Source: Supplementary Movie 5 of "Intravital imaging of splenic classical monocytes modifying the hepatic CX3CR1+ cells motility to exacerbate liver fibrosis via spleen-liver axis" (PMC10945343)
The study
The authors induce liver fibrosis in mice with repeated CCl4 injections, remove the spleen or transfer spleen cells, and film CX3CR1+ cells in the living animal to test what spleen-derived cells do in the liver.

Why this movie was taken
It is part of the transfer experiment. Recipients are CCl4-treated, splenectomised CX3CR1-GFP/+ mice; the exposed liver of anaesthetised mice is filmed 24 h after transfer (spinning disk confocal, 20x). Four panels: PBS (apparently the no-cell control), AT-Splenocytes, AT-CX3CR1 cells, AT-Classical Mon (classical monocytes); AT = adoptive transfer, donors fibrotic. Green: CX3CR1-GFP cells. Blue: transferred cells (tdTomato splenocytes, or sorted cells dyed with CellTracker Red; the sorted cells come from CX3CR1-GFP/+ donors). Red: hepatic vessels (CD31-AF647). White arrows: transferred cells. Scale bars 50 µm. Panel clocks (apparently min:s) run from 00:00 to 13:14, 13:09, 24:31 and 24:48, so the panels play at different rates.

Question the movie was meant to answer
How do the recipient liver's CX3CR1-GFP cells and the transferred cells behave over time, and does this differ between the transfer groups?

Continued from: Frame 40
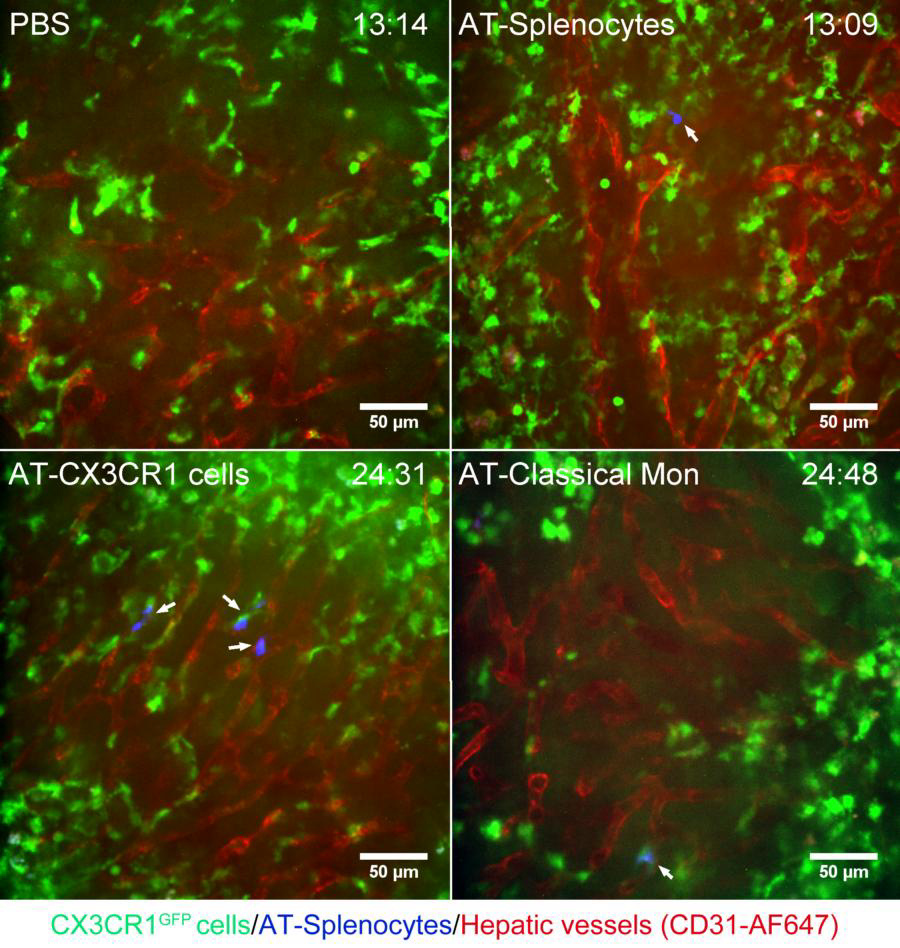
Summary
In these fibrotic livers, many CX3CR1-GFP cells are settled among CD31-marked vessels, but the settled share differs between fields. Over about 100 s, the recipient GFP pattern overlaps itself by about 93% in PBS, 91% after classical monocyte, 85% after CX3CR1-cell and 80% after splenocyte transfer. Branched cells are probably macrophages or dendritic cells; compact ones could be monocytes.

The single transferred splenocyte starts against a recipient GFP cell, stretches to about 24 µm by 02:01, then frees its rear and moves about 23 µm in all. It creeps at 2-4 µm/min without a clear stop until about 08:00. It then extends a process that lies against a branched GFP cell from 08:46 to 11:48 and withdraws it by 13:09. Actin-driven motility is the likely mechanism.

The three donor CX3CR1 cells and one donor classical monocyte keep their sites for over 24 minutes, so adhesion or confinement holds them. Recipient GFP cells crawl in the splenocyte recipient's large vessel throughout, dim ones from the first minutes and bright round ones from 08:46, mostly at 4-14 µm/min. Others shuttle both ways along a CD31-lined sinusoid in the CX3CR1-cell recipient at about 7-11 µm/min.

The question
The movie answers partly. Donor cells are present 24 h after transfer: the splenocyte migrates slowly (00:00, 03:22, 13:09), while the donor CX3CR1 cells and classical monocyte stay put (00:00 to 24:31 and 24:48). The splenocyte appears to touch two recipient GFP cells in turn, for at least two and about three minutes; both contacts end, and membrane contact is not proven. Recipient cells are least mobile in PBS and most mobile after splenocyte transfer, even away from the large vessel. The movie does not establish this as a transfer effect: each group has one field, arrowed donors number one to three, cell density and vessel size differ, and focus and CD31 signal decline in some panels. It also cannot show whether transfer recruited recipient cells, because there is no view before transfer.

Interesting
1. Recipient GFP cells crawl in the large vessel (05:03, 10:07, 13:09) and reverse direction in a sinusoid of the CX3CR1-cell recipient (04:24, 08:48). Similar crawling cells in mouse liver were Ly6C-low monocytes, moving independently of flow [PMC4072804]. Confidence is moderate for crawling, low for subset. Test with Ly6C labelling, a flow tracer, faster imaging and LFA-1 blockade.

2. Donor CX3CR1 cells differ in GFP: it overlaps the dye clearly in one but is weak in another (00:00, 24:31). Donors may lower CX3CR1 as they mature, or dye may have passed to other cells by phagocytosis. Confidence is low, as cells overlap in depth. Test by transferring genetically marked donors and sorting dye-positive cells.

3. Unarrowed cells with faint, mixed signal sit still in the splenocyte field, and an unarrowed dye-bearing spot sits in a GFP cluster of the classical monocyte field (both at 00:00). They could be deeper donors or macrophages holding autofluorescent debris. Many cells in the PBS panel of the companion transfer movie carry mixed signal with almost none in the donor channel, so autofluorescence is plausible for part of it. Confidence is low. Test with spectral imaging of untransferred fibrotic liver and F4/80 staining.

